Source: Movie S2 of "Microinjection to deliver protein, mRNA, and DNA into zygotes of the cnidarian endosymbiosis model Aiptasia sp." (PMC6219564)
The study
The authors develop microinjection of zygotes of the small sea anemone Aiptasia, a laboratory model for coral-algal symbiosis. Its larvae take up dinoflagellate algae from the surrounding water.

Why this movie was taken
It is a test of live confocal imaging in the endoderm of a larva given algae. The zygote was injected with NLS-eGFP-2A-mCherry-CaaX mRNA, and the larva was incubated for 1 day with Symbiodinium strain SSB01 (100,000 cells/ml), embedded in low-melt agarose to restrict movement, and imaged 3 days after fertilization. Left panel: mCherry channel alone, grayscale (farnesylated mCherry, directed to membranes). Right panel: merge of mCherry (magenta), eGFP with a nuclear localization signal (green, nuclei) and algal red autofluorescence (cyan). Algae can also autofluoresce in the mCherry channel. One frame per 2.5 s; the printed clock runs from 0 to 115 s. Scale bar 10 µm.

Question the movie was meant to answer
What can be made out of host cells and algae in the endoderm of a living larva, and what changes or moves over about two minutes?

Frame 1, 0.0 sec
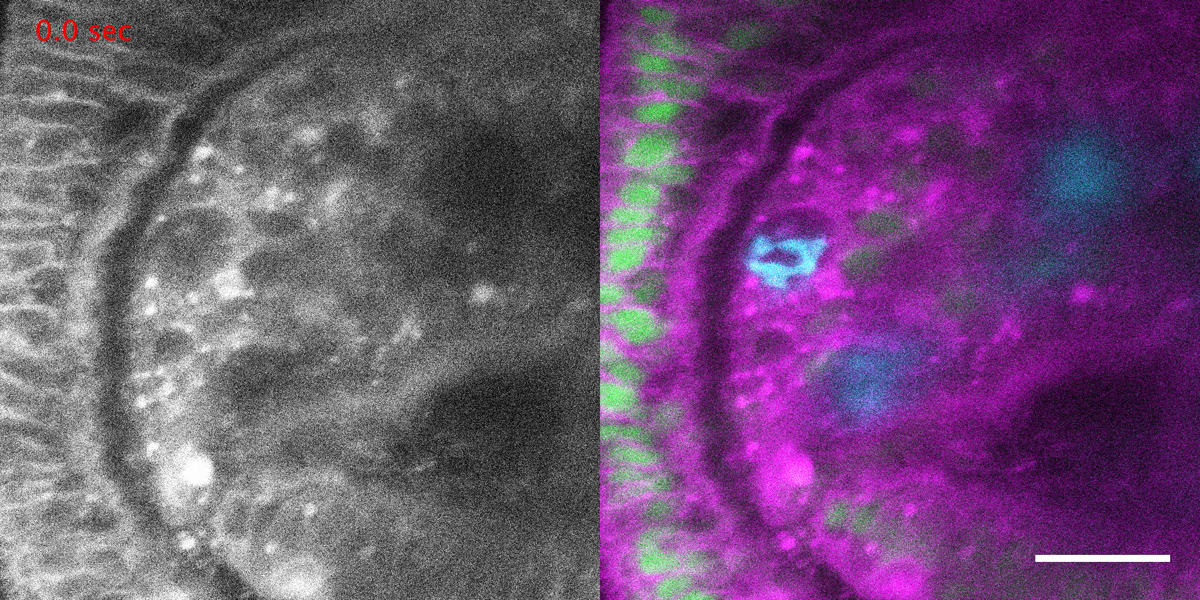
This Aiptasia larva has two cell layers separated by mesoglea, a thin extracellular matrix. The injected mRNA encodes two proteins separated at the 2A site: eGFP imported into nuclei and farnesylated mCherry anchored in membranes. In Aiptasia larvae, algae taken in through the mouth are phagocytosed by endodermal cells and kept in a host-membrane-bound vacuole, the symbiosome. Here the test is whether host membranes and algae can be followed together, and which compartments move within two minutes.

The ectoderm is a tight columnar epithelium, with mCherry outlining narrow cells and eGFP filling closely stacked nuclei. Across the dark, unlabelled mesoglea, the endoderm is less orderly: its membranes are hazier, its few visible nuclei are dim, and it is packed with mCherry-bright granules, probably endosomes, lysosomes or other digestive vesicles, though autofluorescence could contribute. The dimmer nuclei may reflect depth as much as less reporter.

One alga lies sharply in focus against the mesoglea, its lobed chloroplast, about 6 µm across, surrounding a chlorophyll-poor centre. That basal position suggests a host cell has already internalized it, but no distinct symbiosome membrane can be resolved. Diffuse chlorophyll patches deeper inside are probably algae outside the focal plane. The dark inner spaces may be gastric cavity.

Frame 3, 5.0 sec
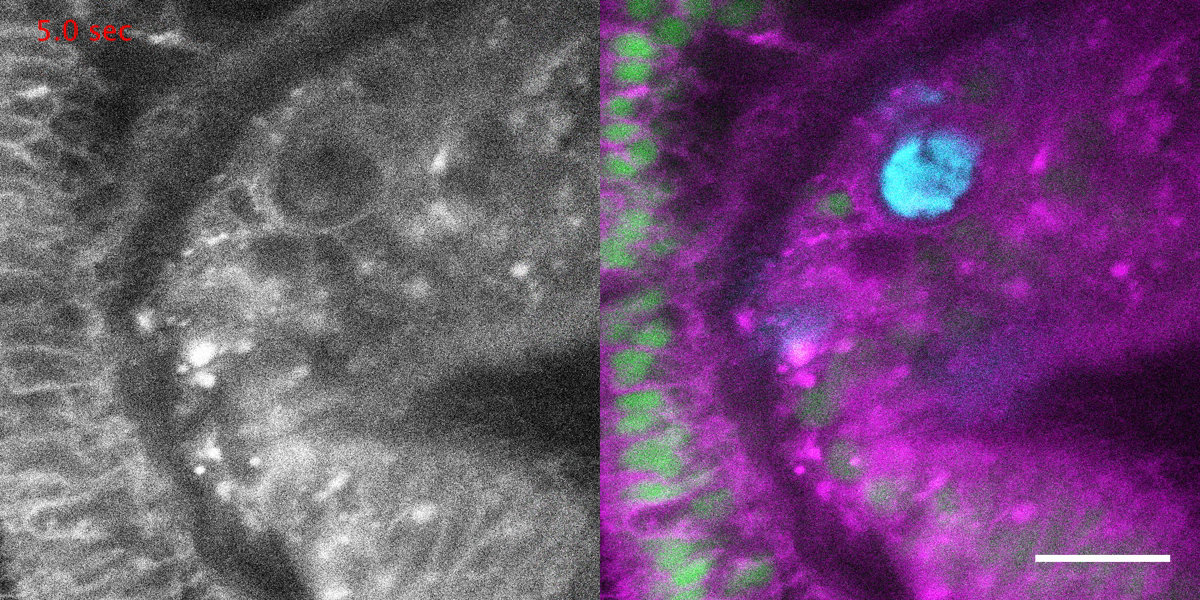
The larva is still moving inside the agarose, so the confocal plane now cuts different tissue. Ectodermal nuclei, mesoglea and endodermal granules all change together within 5 s, which fits whole-body rotation or contraction, driven by cilia or muscle, far better than every cell rearranging independently. The mesoglea's broader, blurrier profile probably reflects an oblique cut. Individual vesicles cannot be followed across this shift, so it gives no evidence of trafficking.

The new plane reveals the host-alga boundary more clearly. A rounded alga, about 7 µm across, lies in the endoderm, and its chlorophyll fills a dark area in mCherry that is bordered by a thin, nearly continuous membrane. This close-fitting rim is a good candidate for the symbiosome membrane and strengthens the case for internalization, although closely apposed host plasma membrane remains possible. The alga's fuller chlorophyll profile probably comes from cutting a peripheral chloroplast at a different level. It need not be the alga seen earlier, and no uptake was seen.

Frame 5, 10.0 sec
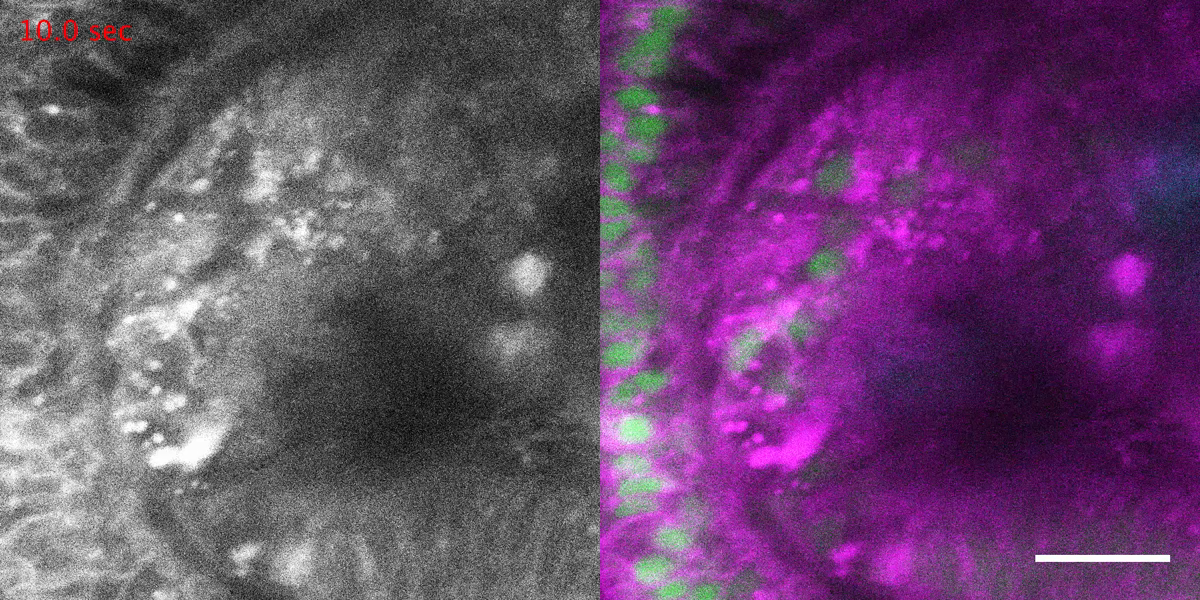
The larva keeps turning or contracting, carrying the alga out of the optical section within 2.5 s. A phagocytic cell could not expel or digest an alga that fast, and the surrounding nuclei and membranes change with it. By 10 s only diffuse chlorophyll remains, probably from out-of-focus algae.

This level shows the endoderm's polarity better. Its cells curve around a larger dark space, strengthening the earlier reading of gastric cavity. At 7.5 s fine mCherry-positive threads reached into that space. They are probably cilia, since farnesylated mCherry would also coat ciliary membranes and cnidarian endoderm is commonly ciliated. Many of the mCherry-bright granules, roughly 1 µm across, crowd around dim nuclei near the mesoglea, while the cytoplasm facing the cavity is smoother. That fits an endolysosomal or storage compartment held basally, although the granules seen now are probably different ones brought into focus.

Two rounded bodies about 3 µm wide, without eGFP or algal signal, appear in or beside the cavity. They could be large vesicles, cell fragments or autofluorescent debris.

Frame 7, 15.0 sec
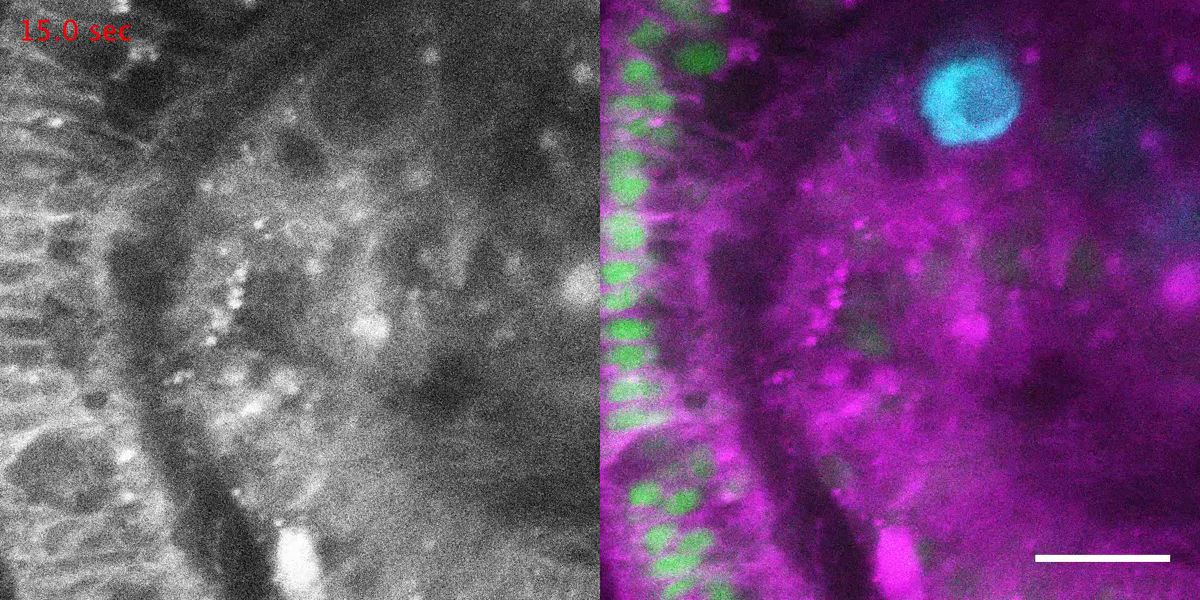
The larva is still turning or contracting, and this sweeps several algae through the optical section, showing that its endoderm holds more than one. At 12.5 s at least four chlorophyll-bearing bodies were spread from the mesoglea inward, supporting the view that the earlier diffuse patches were out-of-focus algae. By 15 s one alga is sharp, about 7 µm across, its chloroplast wrapped around a chlorophyll-poor centre. It cannot be matched to any earlier alga.

The best view of the host-alga boundary came at 12.5 s, when a smooth mCherry ring about 7 µm wide enclosed an alga against the mesoglea, with a narrow gap on one side. That fits a symbiosome membrane around a walled alga, although motion between channel scans could create the gap.

Rounded mCherry-bright bodies of 2–3 µm also lay beside that alga within the endoderm, so similar bodies seen near the cavity may be large host vesicles. In the ectoderm, a swollen mCherry-poor profile is possibly a gland cell or stinging cell.

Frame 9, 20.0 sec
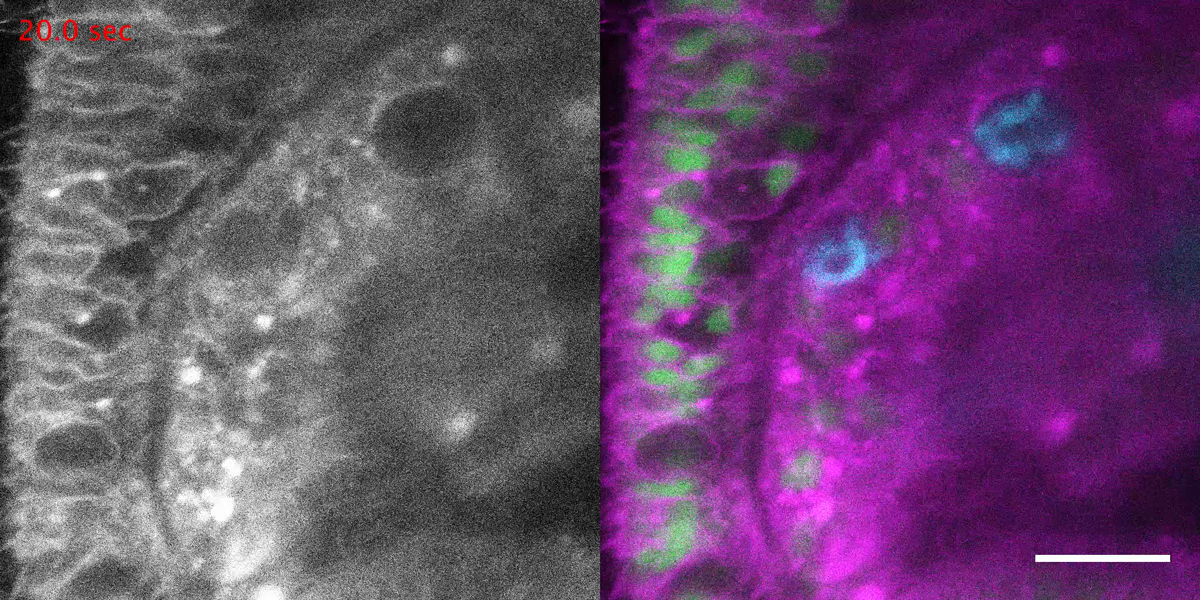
The larva is still turning or contracting, and by 20 s the section crosses its body wall more squarely. Ectodermal cells now show their full height, about 10 µm, from a finely fringed outer surface, probably microvilli or cilia, to the mesoglea. The mesoglea has narrowed from several micrometres to little more than one within 5 s, supporting an earlier oblique cut rather than real thinning.

Two algae occupy the endodermal band between mesoglea and cavity, strengthening the case for internalization. The larger fills an mCherry-poor profile about 7–8 µm wide with a faint rim, a possible symbiosome membrane. The other lies near the mesoglea beside a dim eGFP-positive nucleus, perhaps its host cell's, although no cell border proves this. Their uneven chlorophyll probably reflects different cuts through lobed chloroplasts, not chlorophyll loss.

Several ectodermal cells contain mCherry-poor compartments, one beside a displaced nucleus. That fits secretory stores or stinging capsules, but does not distinguish them.

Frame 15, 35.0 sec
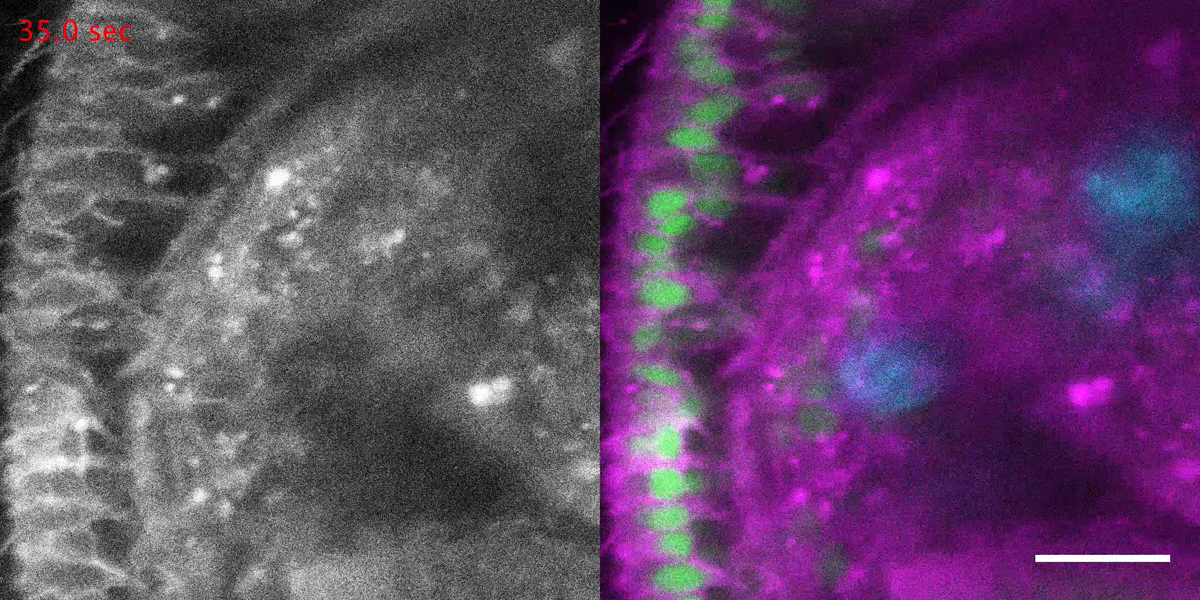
The larva is rolling, and by 22.5 s it has made about one full turn: an alga against the mesoglea, two hazier ones deeper in, the cavity and the granules return to nearly their arrangement at 0 s. The alga-free aspect at 32.5 s likewise resembles 7.5 s. A return favours steady spinning over contraction. Aiptasia larvae are known to spin by ciliary beating (PMC6592900), and at roughly 15° per second an alga near the mesoglea would cross the section in about a second, leaving little overlap between frames.

The roll shows how heavily the endoderm is colonized. At 27.5 s at least five chlorophyll-bearing bodies lay between mesoglea and cavity. Two algae touched at 25 s and could be daughters of one division or neighbours.

At 27.5 s one alga's profile, partly bordered by an mCherry ring, held a spot of about 2 µm, either an autofluorescent algal inclusion or a host vesicle overlapping it in depth. At 30 s an alga beside the mesoglea had the clearest host boundary so far, a nearly complete ring about 7 µm across that continued past a notch in the chlorophyll. It therefore follows the whole alga rather than the chloroplast, which strengthens the symbiosome reading, though closely fitting plasma membrane is not excluded.

Threads at least 5 µm long extend from the ectoderm at 35 s, too long for typical microvilli. They are probably the cilia driving the spin.

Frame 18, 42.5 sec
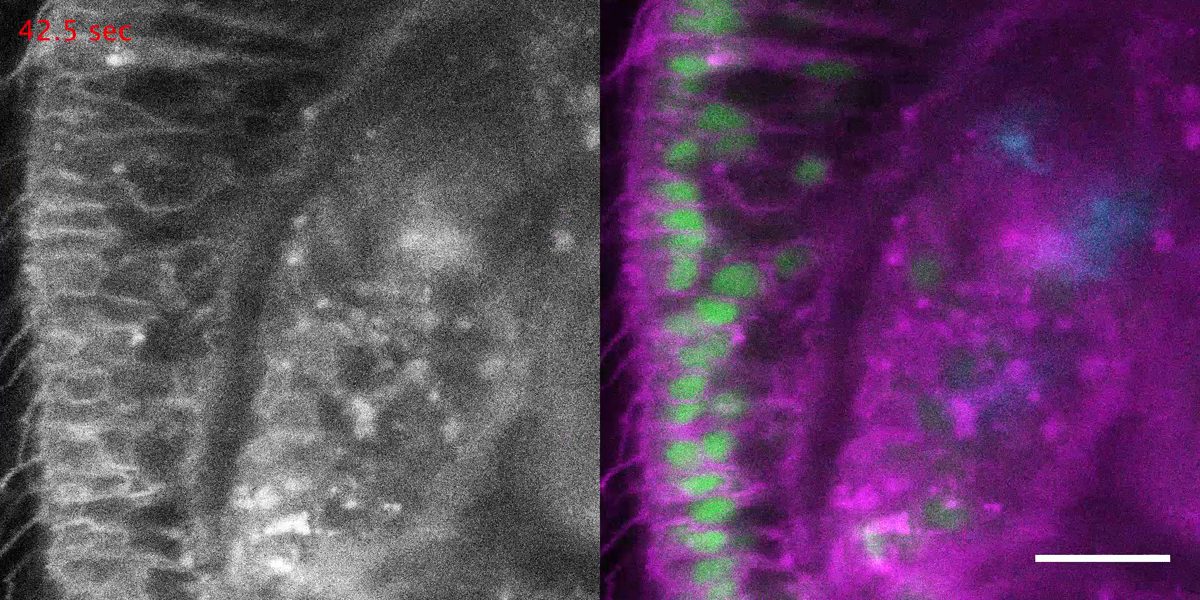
The larva keeps rolling in the same order of aspects: the algae-rich views of 12.5 and 15 s return one turn later, at 37.5 and 40 s, and by 42.5 s only chlorophyll haze is left. The alga near the mesoglea at 37.5 s is therefore probably the ringed alga of 12.5 s, held in the same part of the endoderm for a full turn.

At 37.5 s two algae each lay inside an mCherry ring about 7.5–9 µm across, larger than the chlorophyll it enclosed. The gaps faced nearly opposite sides, so a simple sideways shift between channel scans cannot explain both. They probably hold chlorophyll-poor algal cytoplasm or vacuole space, which strengthens the symbiosome reading.

Between these algae lay bright, elongated mCherry bodies, and at 40 s rounder ones of 1–3 µm. They are probably large endolysosomes, but the change in plane means no fusion or reshaping can be inferred.

Threads now fringe most of the ectoderm, spaced roughly one per cell and slanting the same way. This supports the cilia reading, as cnidarian epithelial cells typically bear one each. Rounder eGFP-positive nuclei below the main row may belong to basal neurons or developing stinging cells.

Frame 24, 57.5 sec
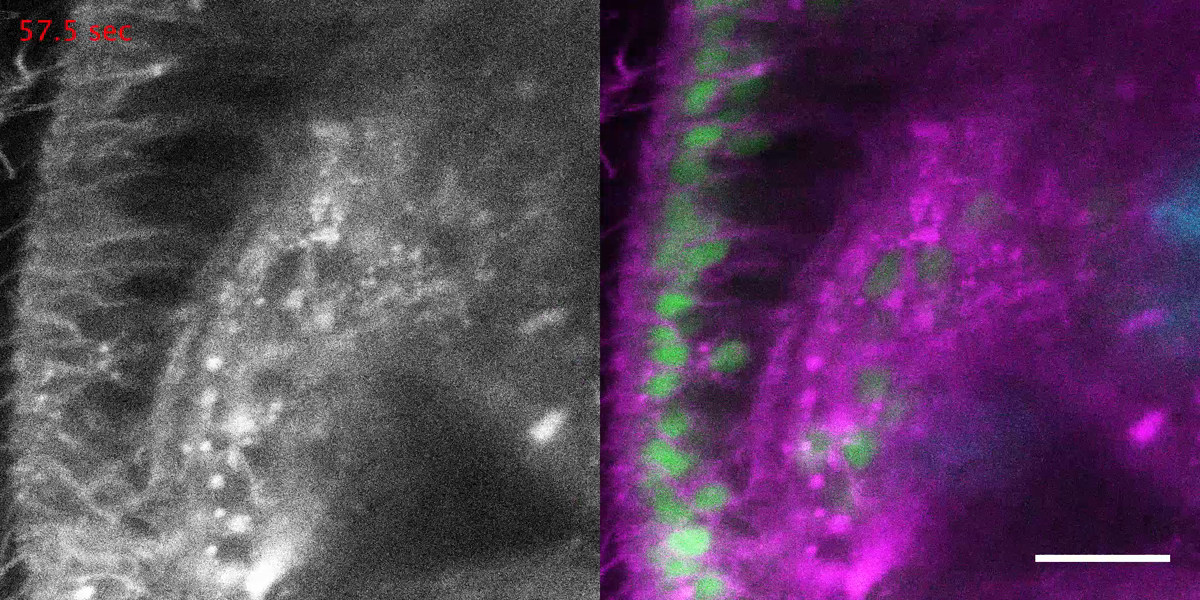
The larva completes its second turn at about 47.5 s, when the aspect of 0 and 22.5 s faces the section again. The following views run in the familiar order: algae until 52.5 s, then an alga-free aspect at 55 s much like that at 32.5 s. The algae are being rotated away, not digested or expelled.

At 45 s a thin mCherry ring about 7 µm across enclosed an alga whose visible chlorophyll filled only part of it, with a cluster of bright mCherry bodies alongside. Again the ring does not trace the chloroplast, which supports the symbiosome reading. At 47.5 s another alga's dark profile held a spot of about 2 µm in a chlorophyll-poor region, like the one at 27.5 s. Host membrane should not enter a walled alga, so this is probably an autofluorescent algal inclusion, such as an accumulation body, or a host vesicle overlapping it in depth.

A bright mCherry cluster at 55 s lies where one lay at 32.5 s, and by 57.5 s granules of about 1 µm again line the endoderm's basal side among dim nuclei, as at 35 s. These are returning views of the same sector, so they show that the basal arrangement persists for a turn rather than adding an independent example. The ectodermal threads, now bent in different directions, fit beating cilia, although 2.5 s sampling cannot resolve strokes.

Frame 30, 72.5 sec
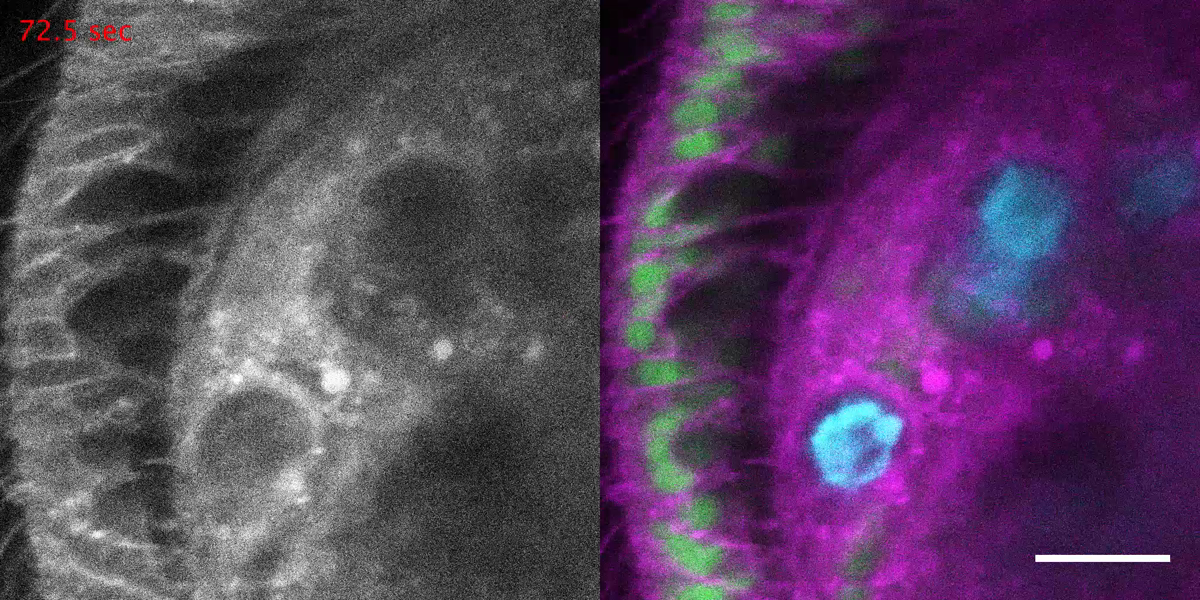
The larva begins its third turn and brings the same algae back. At least four crossed the section at 60 s, in the aspect last seen at 37.5 s. By 72.5 s the alga seen beside the mesoglea at 47.5 s has returned, a deeper pair of chlorophyll patches with it, so this alga has stayed in place through a 25 s turn. The spot then in its profile is not visible, so the section probably cuts it at another level or the spot was a separate vesicle.

The host boundary is now better separated. At 65 s a curved mCherry membrane about 9 µm across surrounded an alga whose chlorophyll showed only as branched lobes, while a straight membrane, probably a border between host cells, ran alongside. Two distinct membranes strengthen the symbiosome reading. At 72.5 s the returned alga lies in a ring about 9 µm across with a narrow gap, and a flattened, dim eGFP-positive nucleus beside it may be its host's, pushed aside.

The wide dark band below the ectodermal nuclei is not mesoglea: fine membranes cross it and close around rounded compartments, so it is probably basal ectoderm. The mesoglea remains the thin layer against the endoderm. At this same aspect the ectoderm measured about 10 µm deep at 22.5 s and about 13 µm now. The section has probably drifted to a thicker level of the body, since growth would not be this fast, but a slow change of body shape is possible. One ectodermal nucleus curves around such a compartment, fitting a gland cell or developing stinging cell.

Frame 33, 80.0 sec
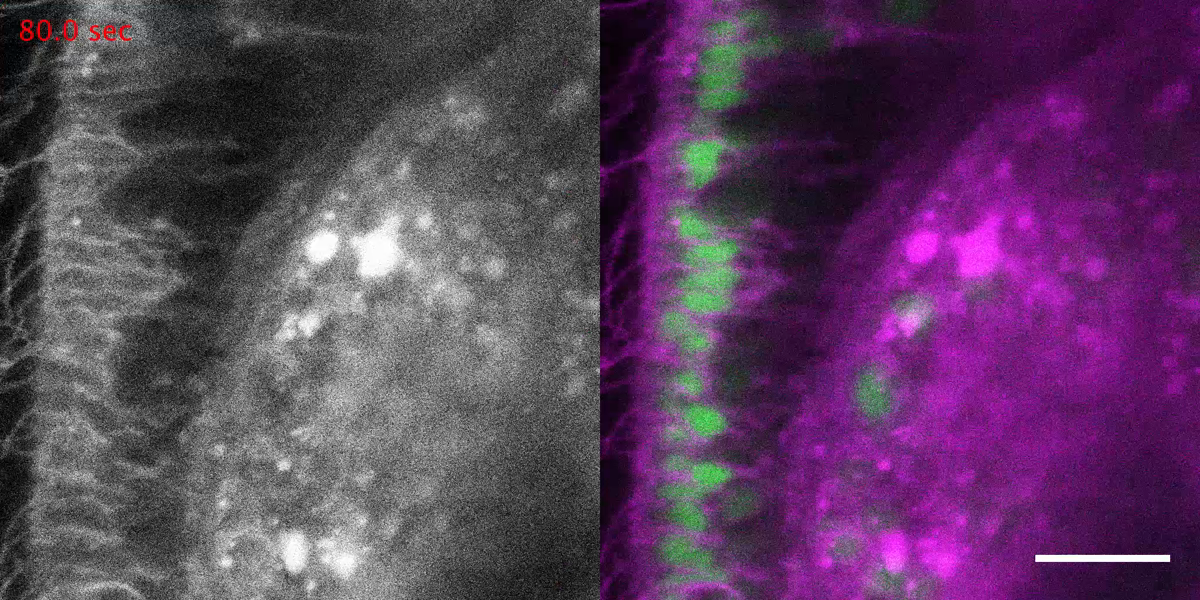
The larva keeps rolling, and each view repeats one from 25 s before: 75 s matches 50 s, 77.5 s matches 52.5 s, and the alga-free aspect at 80 s matches 55 s. The algae are therefore neither lost nor rearranged as they leave the section.

At 75 s an oblong mCherry-poor profile, about 8 by 12 µm, overlapped two chlorophyll bodies, and the same pair lay side by side a turn earlier. They could share a vacuole or lie in adjoining ones, as no partition is resolved, but they did not visibly separate or merge in that time.

At 77.5 s the alga last seen at 52.5 s showed a branched chloroplast within a close mCherry boundary, while host membranes converged basally below it, probably outlining a tapering endodermal cell. A spot of about 2 µm in the mCherry channel lay inside its profile, as in algae at 12.5, 27.5 and 47.5 s. Repetition in several algae favours an autofluorescent algal inclusion, though this alga showed no clear spot at 52.5 s, so an overlapping host vesicle remains possible.

By 80 s bright mCherry bodies of 2–4 µm lie near dim endodermal nuclei, where a bright cluster lay at 55 s. They lack chlorophyll signal, so they are probably long-lasting host endolysosomes or autofluorescent remnants rather than intact algae.

A dim nucleus inside the dark band at 75 s, and thin membrane processes crossing it at 80 s, support reading that band as basal ectoderm.

